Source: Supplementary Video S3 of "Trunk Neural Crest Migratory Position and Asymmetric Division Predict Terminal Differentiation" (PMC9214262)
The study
The authors film trunk neural crest cells in living, anaesthetised zebrafish embryos and track single cells from early migration to their final sites. These cells migrate ventrally in single-file chains, with one leader at the front and followers behind it.

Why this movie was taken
To follow the individual cells of one chain over many hours. The embryo is Sox10:mG, in which neural crest membranes are green and nuclei magenta. Panel A shows fluorescence; panel B shows the nuclei in grey with coloured dots and lines marking tracked cells. In the first frame F1 is pink-red, F2 green and F3 orange; the leader has no dot. L: leader; F1, F2, F3: first, second and third followers. Yellow arrowheads are the authors' marks for divisions. Lateral view; anterior left, dorsal top. The clock gives minutes past 18 hpf, from 240 to 1020 min (about 22 to 35 hpf). Long movies were taken every 20 or 30 min; which applies here is not stated. The related figure gives the level of somite 9. No scale bar is visible in the frames seen.

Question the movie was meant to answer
How does each labelled cell move and behave over time, and where does it end up?

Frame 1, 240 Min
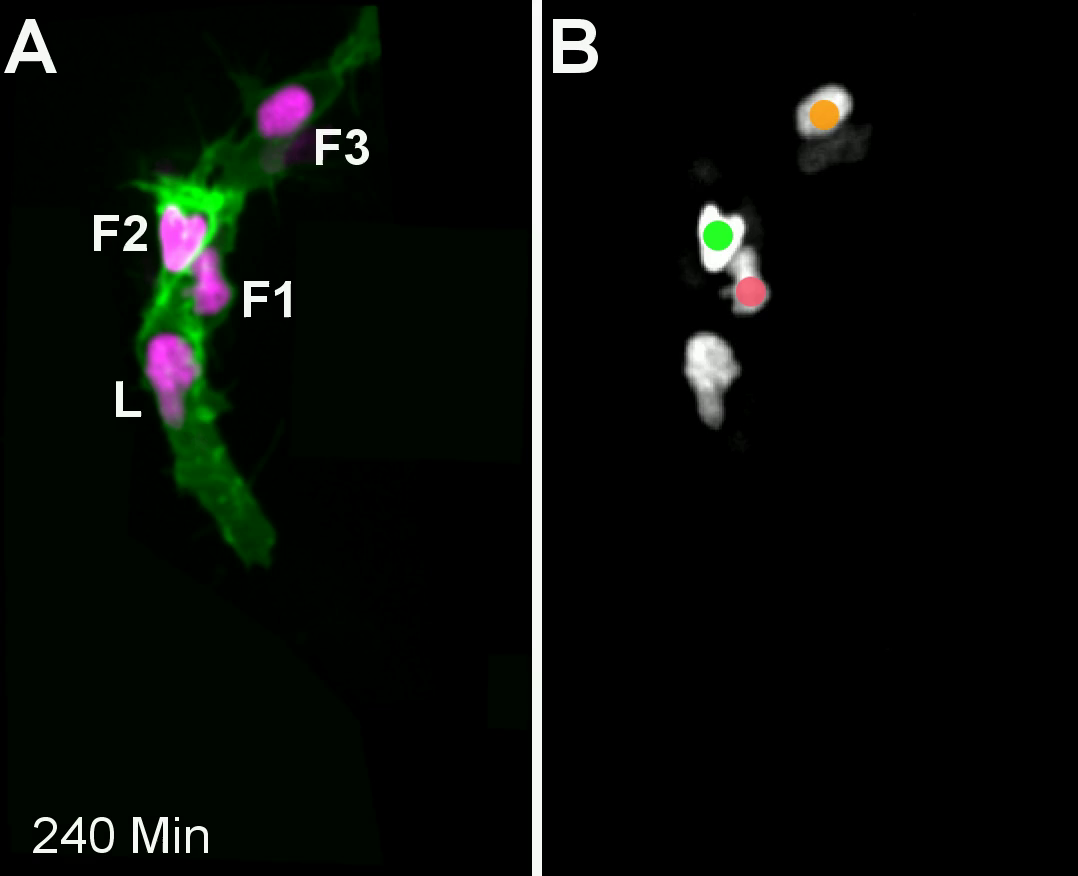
Trunk neural crest cells leave the dorsal neural tube and, at this level, crawl ventrally between the somite and the neural tube and notochord. Other work shows that leaders are typically larger, faster and more persistent in direction, that followers need contact with their neighbours and often change places (PMC4893160), and that Notch signalling helps assign these roles (PMC9129880). The crest gives rise to sensory and sympathetic neurons, glia and pigment cells. Following each nucleus and its membrane will test whether a cell's place in the chain is kept, when it divides, and whether that place relates to where its progeny settle.

At about 22 hpf the chain is already assembled and polarised. The leader extends one broad process ventrally, well ahead of its nucleus, and no labelled cell lies in front of it. Its nucleus tapers toward that process, probably because it is being drawn or squeezed forward. F1 and F2 are packed behind it, with F1's nucleus lying obliquely ventral and posterior to F2's and touching it, so the file holds but is already crowded. F1's narrow, bent nucleus suggests confinement. F2's compact, bright nucleus might be deformed or condensing before mitosis, which one frame cannot settle. F3 lags dorsally, but membrane processes bridge the gap to F2, consistent with contact. A dim nucleus beside F3 is untracked.

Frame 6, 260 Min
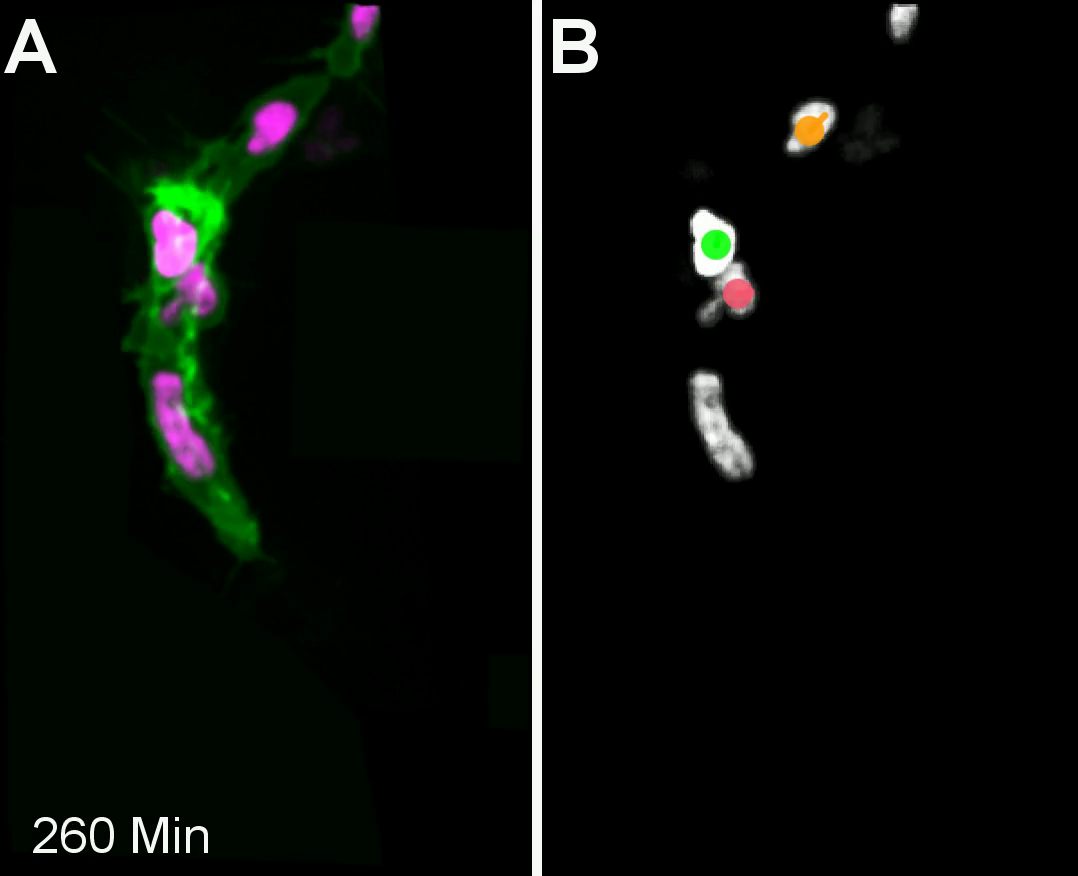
The leader is moving its nucleus into the process it had already laid down. Over these 20 minutes the ventral tip hardly advances, keeping only fine filopodia-like protrusions, while the whole nucleus shifts ventrally and stretches into a curved rod that follows the narrow cell body. This supports the earlier idea of a nucleus drawn or squeezed through a tight path. Actomyosin pushing from behind or pulling from the front could each do this, and the frames do not separate them.

The gap between the leader's nucleus and F1's widens, but membrane still spans it, so the chain appears to stretch without breaking. F1's nucleus barely advances and pushes a thin lobe ventrally, probably probing or squeezing toward the same path. F2 also barely moves; its nucleus has lost its notch but stays bright and undivided, so deformation fits better than imminent mitosis. F3 advances, its nucleus tapering toward F2, and another crest cell's nucleus appears dorsally behind it.

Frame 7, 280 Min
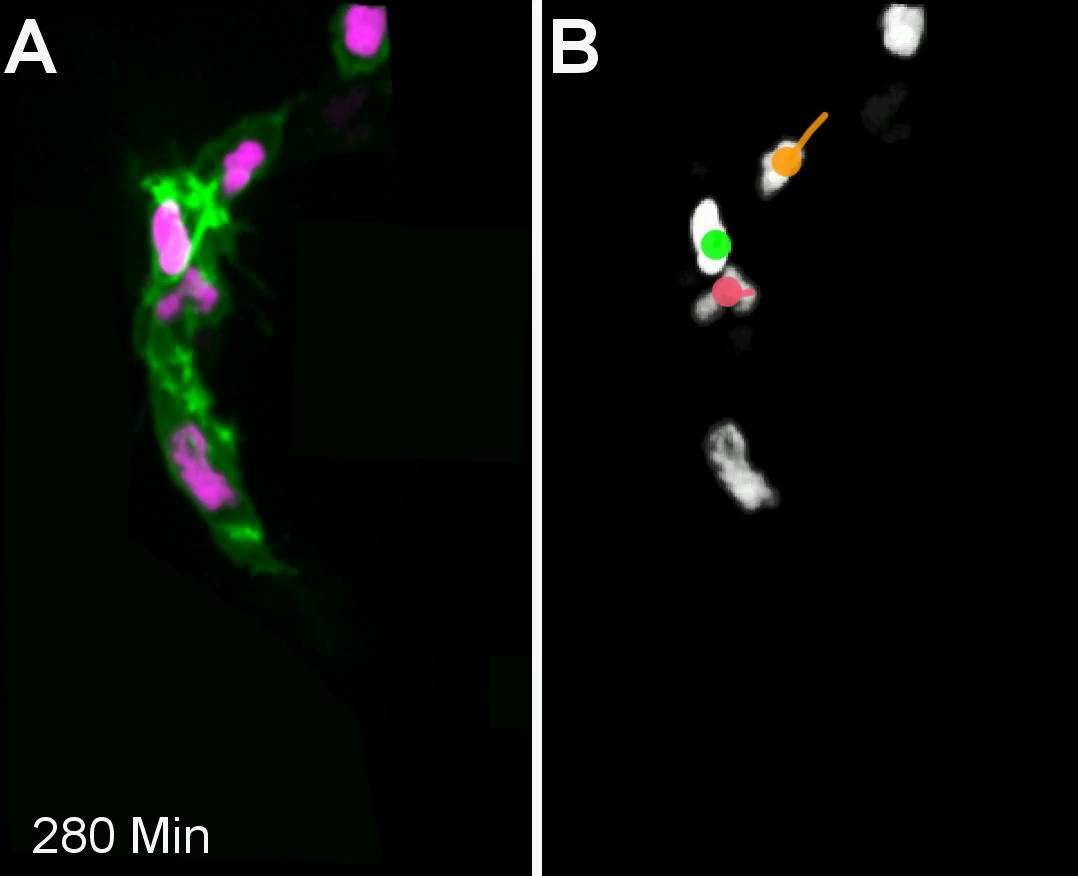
The leader keeps drawing its cell body into its ventral process while its tip gains only a little ground. The rear of its nucleus moves farther than the front, so the curved rod shortens. This is probably elastic recoil after a tight spot or contraction behind the nucleus; a tilt in depth could also contribute. A bright membrane band now lies ahead of the nucleus, perhaps a fold or ruffle where the process is filling.

F1 and F2 still hold their places, so the gap behind the leader widens again, though membrane continues to span it. F1's ventral lobe thickens while its dorsal part stays put. Its small track shift therefore reflects nuclear reshaping more than migration, consistent with a slow squeeze. F2's nucleus narrows and lengthens along the path, further against imminent mitosis.

F3 moves fastest among the followers and closes on F2. Its trailing process thins, and its link to the next dorsal cell is no longer visible, either broken or too faint to see. The chain is stretching in front and compacting behind.

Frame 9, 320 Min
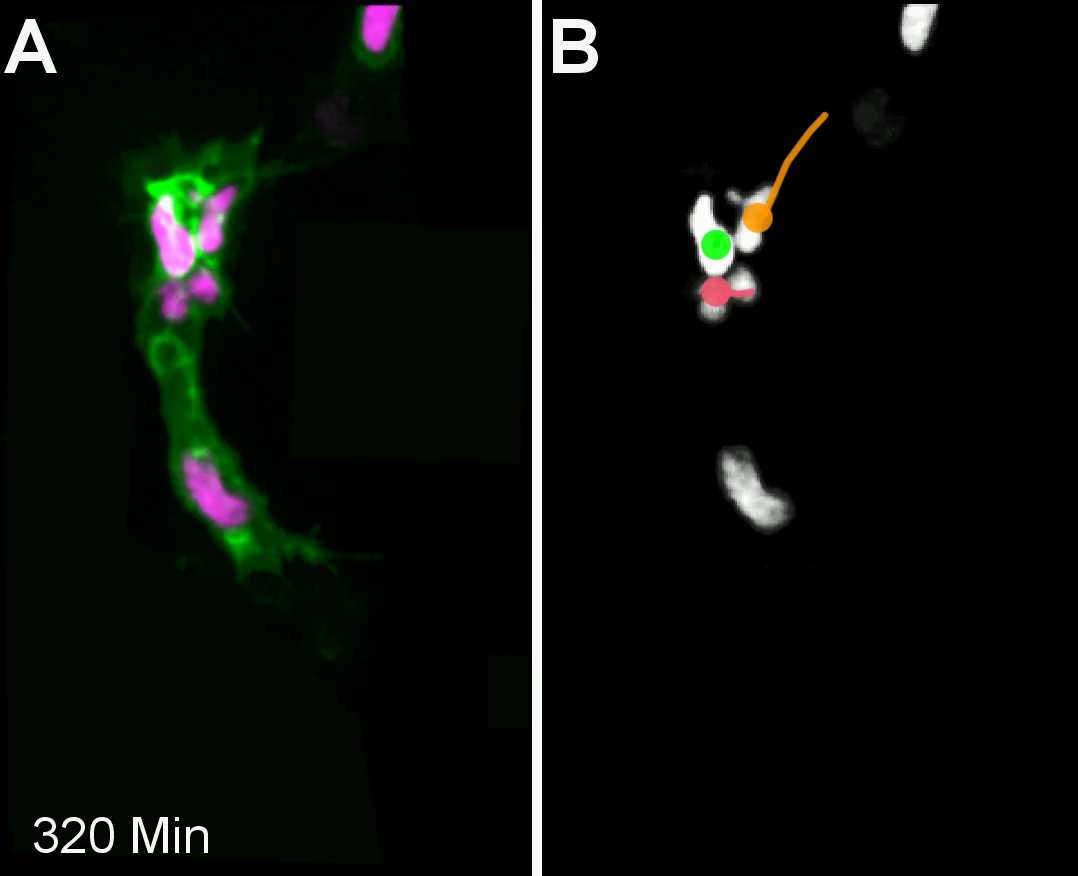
F3 catches up with F2 and then stalls. Almost all of its advance falls in the first 20 minutes, after which its nucleus sits elongated beside F2's, pushing out a small lobe, or shedding a fragment, toward it. Bright membrane gathers between and above the two, fitting close contact or overlapping folds. F2 holds its place, so F3 is probably held up by this crowding, though contact signalling could also slow it. A thin process now reaches toward the dim dorsal cell, so the link I had lost may persist.

F1's nucleus resolves into two lobes, one pointing ventrally. Deep constriction in a tight path is likely, but a division or an overlapping second nucleus cannot be excluded.

The leader's nucleus keeps moving ventrally and the stalk behind it slims. Its tip first lengthens, then forks, with one branch reaching posteriorly while the ventral side seems to pull back, perhaps sampling direction. A membrane ring near F1 could be a fold or a large vesicle.

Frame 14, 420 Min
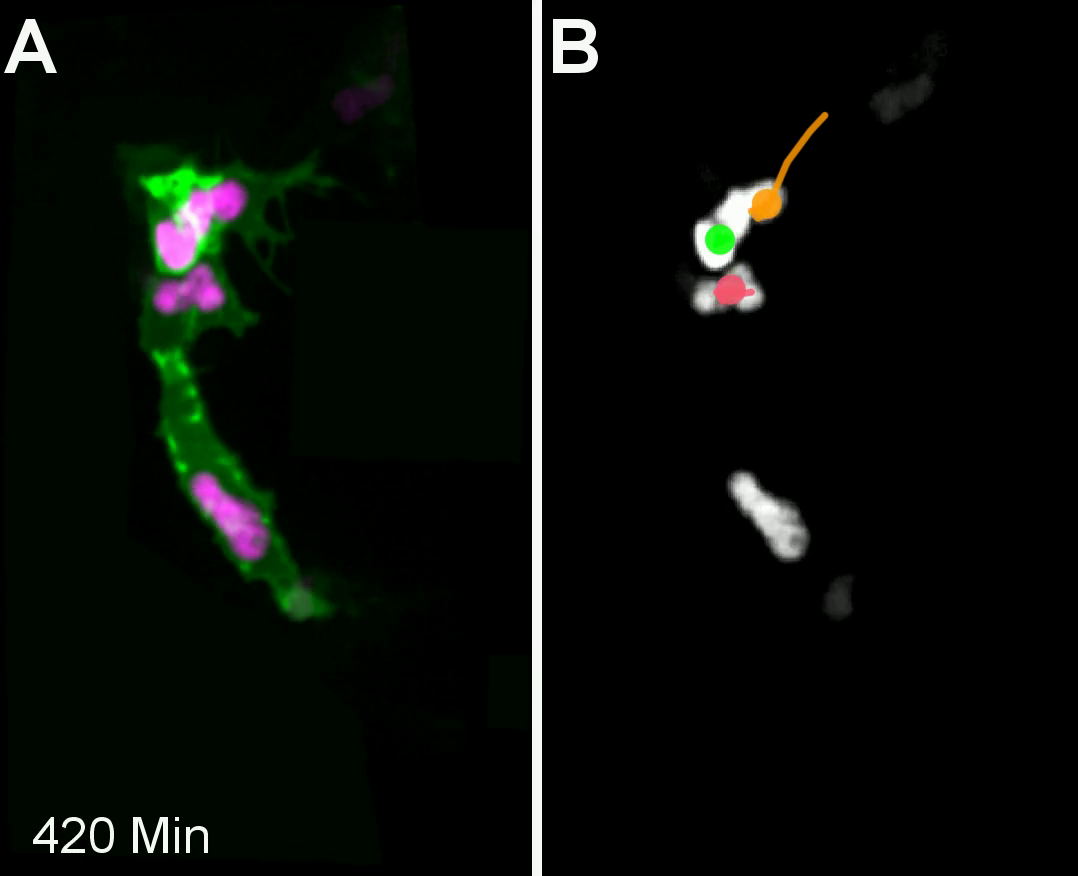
The chain is close to stalled, and only the leader still gains ground. Its nucleus creeps ventrally over these 100 minutes, and its forked tip resolves into one blunt ventral end, as if it had settled on a direction. The gap to F1 widens slightly, still spanned by membrane that now carries bright puncta, perhaps adhesions, folds or vesicles. A dim nuclear-channel signal appears near the tip from 340 min and persists. It could be another cell ahead or at another depth, or a fragment, and is too faint to assign.

F1 stays put. Its lobes remain joined and swing crosswise to the path, so the earlier division now looks unlikely, as does my idea of a nucleus steadily threading ventrally. F2's nucleus shortens and overlaps F3's, with no clear division. F3 drifts slightly back and extends branched protrusions posteriorly and dorsally, so it is still exploring rather than immobile. Crowding, or waiting for F1 to move, could explain the hold-up.

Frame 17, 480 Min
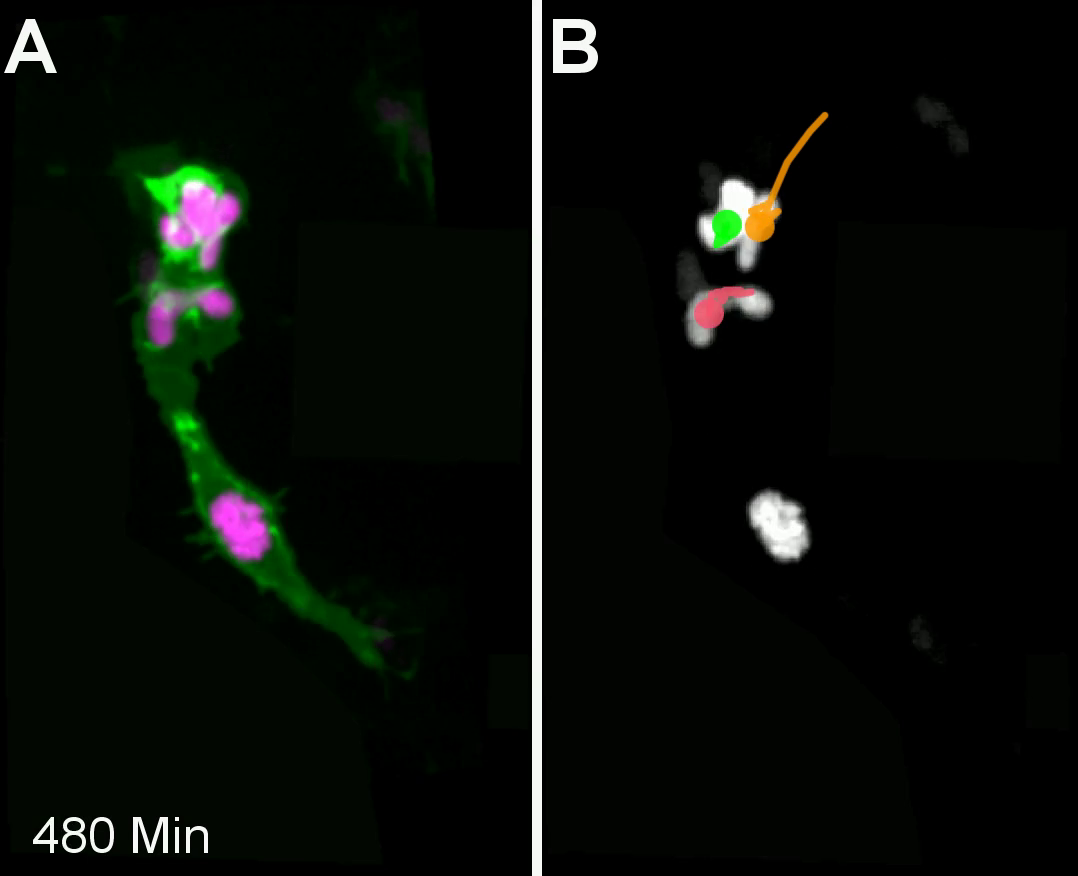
The leader's nucleus creeps forward until 440 min and then stops, while the cell rebuilds its front. Its blunt tip sends out a thin ventral-posterior process within 20 minutes, which thickens and reaches furthest at 460 min, then draws partly back by 480 as the nucleus compacts. My "settled" tip was therefore a pause. Its nucleus bends, curls nearly into a ring, and ends as a compact oval with lumpy histone-like texture. Chromatin condensing before mitosis is likely, though release from confinement could also round it, and no division is visible yet.

The leader's puncta-rich rear withdraws ventrally while F1's dimmer front appears to fill the vacated stretch, so contact is kept. F1's nucleus stretches into an arch, its anterior lobe pushing ventrally and the bridge thinning. This could be straddling an obstacle; the track's shift onto that lobe overstates whole-cell movement.

F3 withdraws its posterior and dorsal protrusions, and a narrow nuclear lobe, probably its own, now points ventrally past F2. Exploration seems to be giving way to renewed ventral squeezing.

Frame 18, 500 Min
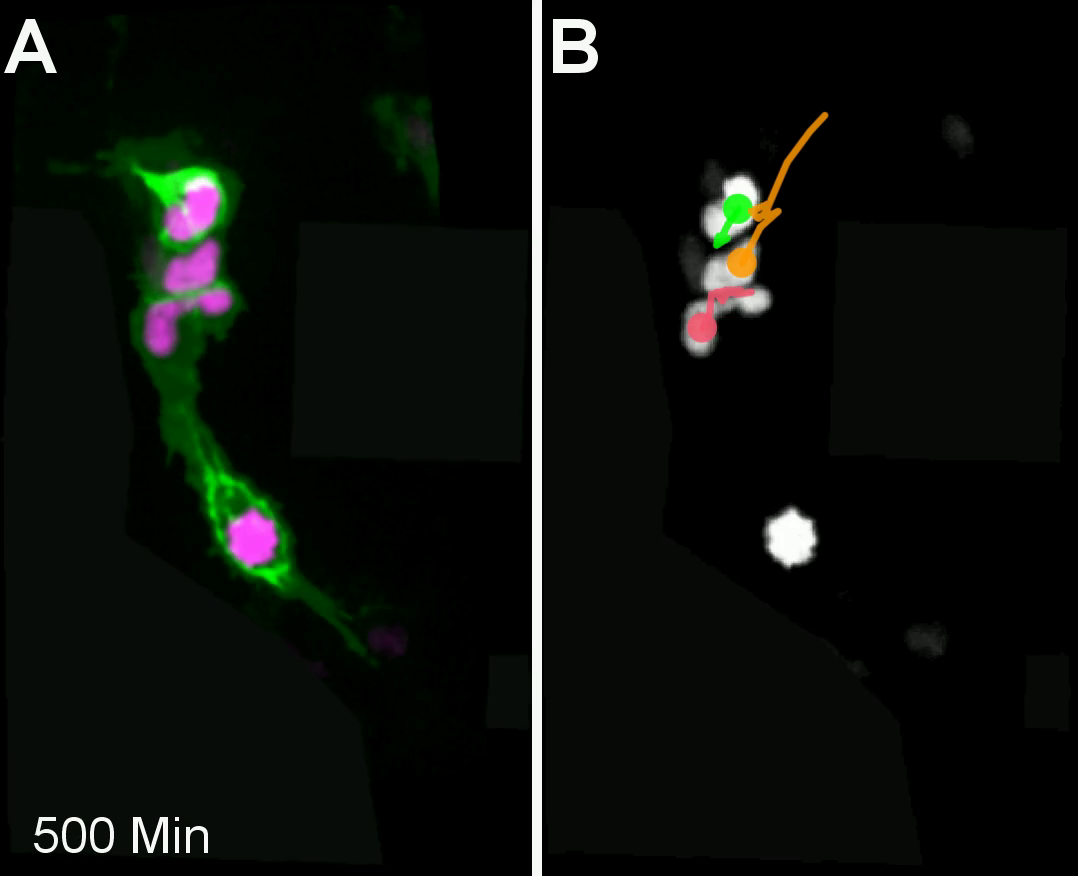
The leader is now very probably entering mitosis. Its chromatin, loosely lumpy at 480 min, has packed into a smaller, very bright, knobbly disc, as in prometaphase, though separation has yet to be seen. The cell body is rounding around it: membrane brightens close to the nucleus and forms loops behind it, while the ventral process thins and its tip draws back slightly. Thin strands still connect it dorsally to F1, so the leader seems to pause without leaving the chain. The rounding probably reflects weakened adhesion and rising cortical tension.

F3 has squeezed past F2. The narrow lobe was evidently its leading end, because the dimmer nucleus has followed it ventrally and widened between F2 and F1. F2, still bright and now cleft, shifts slightly dorsally. Their earlier overlap leaves some identity risk, but the brightness fits the tracks. Follower order is therefore not fixed here.

F1 remains bent, its anterior lobe edging ventrally, with F3 now pressed behind it.

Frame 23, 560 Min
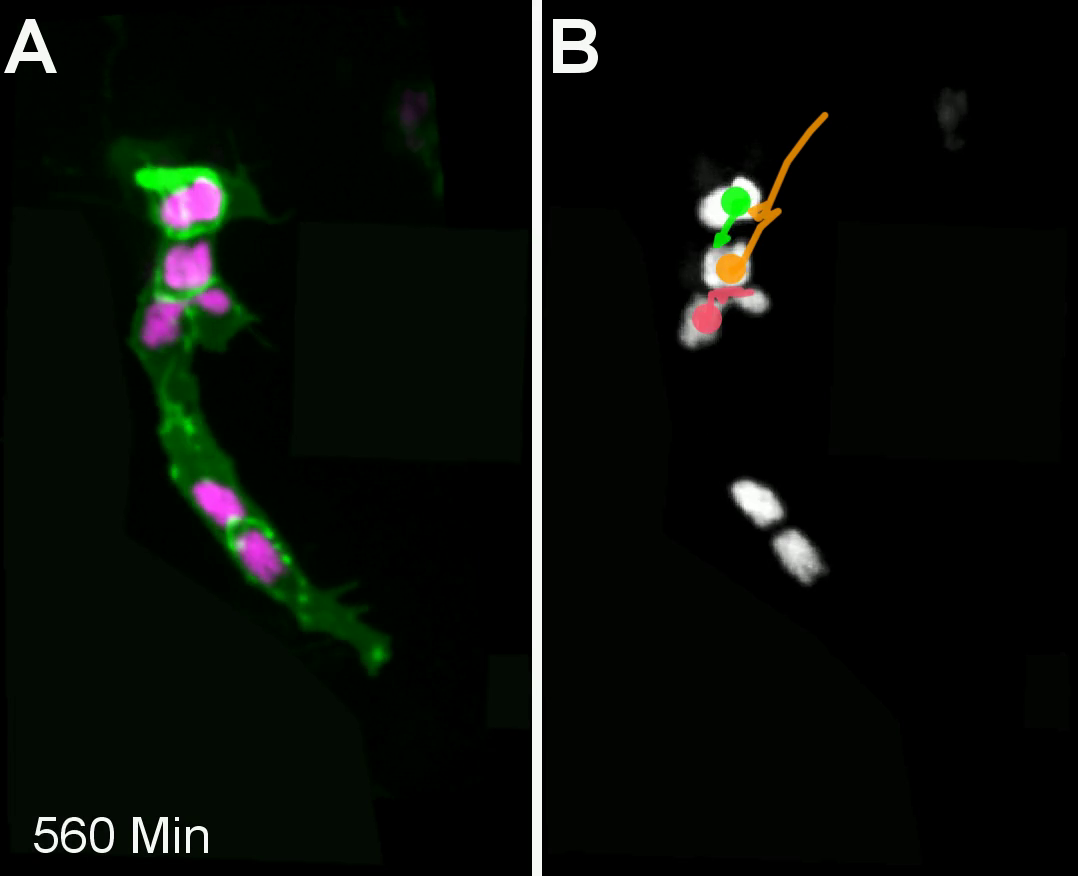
The leader has divided, which confirms the mitotic entry suggested at 500 min. By 520 min two compact chromatin masses lie one behind the other along the path, with paired membranes between them as in late division. The spindle therefore probably lay along the migration axis, perhaps guided by the narrow corridor, so both daughters are born in single file.

The ventral daughter inherits the process, which draws back during division, then regains its former reach and broadens with side filopodia by 540–560 min. It takes the front position. Both nuclei decondense and lengthen along the path but barely advance, so protrusion recovers before nuclear movement. The dorsal daughter fills the stretch toward F1, its puncta-rich rear keeping the chain connected.

F1 stays bent and its anterior lobe slips back slightly, while posterior protrusions come and go. F3's nucleus bends, notches and then becomes compact and brighter. This could be early condensation or reshaping against F1. F2 remains behind it and sends out a posterior protrusion.

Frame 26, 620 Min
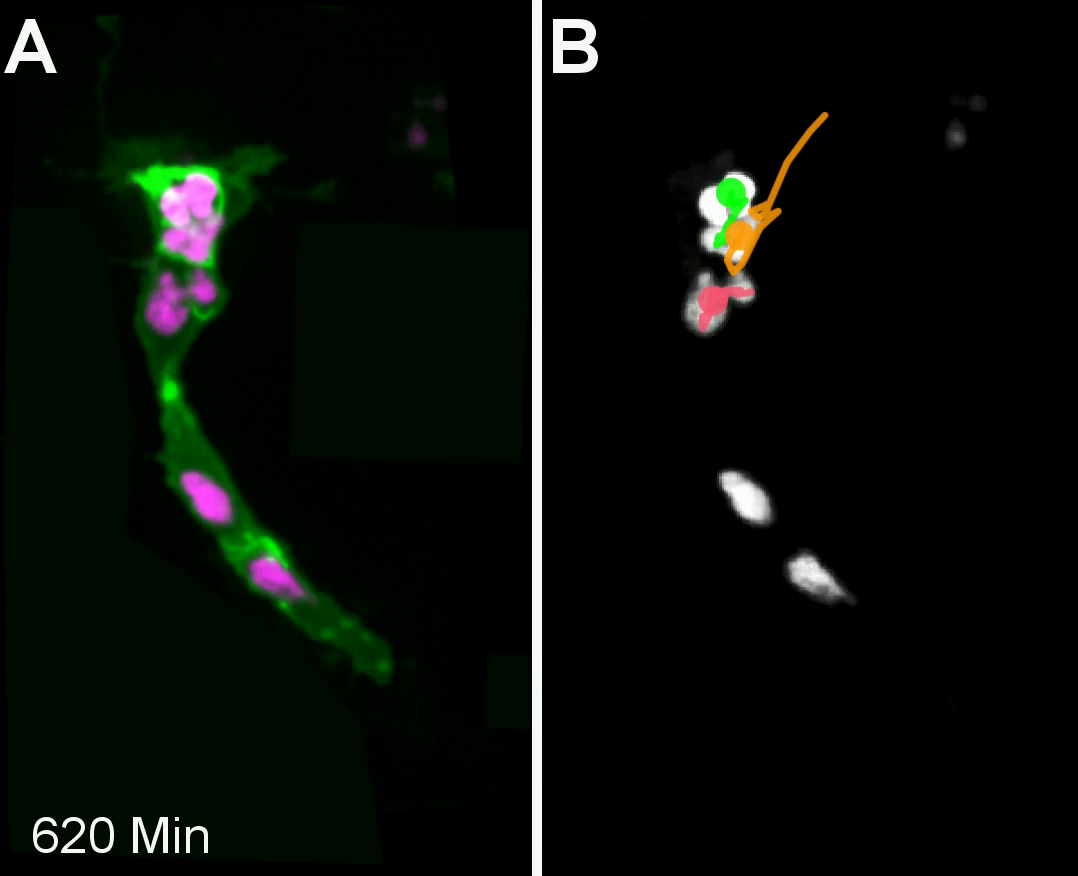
The chain is now moving apart in two directions around a thinning junction. The leader's ventral daughter edges its nucleus toward its process, and the nucleus ends tapered at its front. The tip splays at 600 min, then becomes blunt again with little net gain. The dorsal daughter follows closely until 600 min, then its nucleus slips back, opening a gap where membrane gathers. With division over, the sisters are starting to move separately, though membrane remains continuous between them.

F1 withdraws its posterior protrusion, and its lobed nucleus shifts slightly dorsally. Its contact with the dorsal daughter narrows to a neck, to about half its former width by 600 min, with a bright membrane spot that is probably an adhesion or folded membrane. Tension could stretch it, but nothing here reports force.

F3 loses most of its recent advance, its nucleus clefting, compacting and then pressing lobed against F2's. With no division seen, reshaping now fits better than my early condensation idea. F2 stays high with a more deeply lobed nucleus. Fine dorsal and posterior protrusions spread from this cluster at 600 min, then a broader posterior one, so its cells are probing while stalled, probably by crowding.

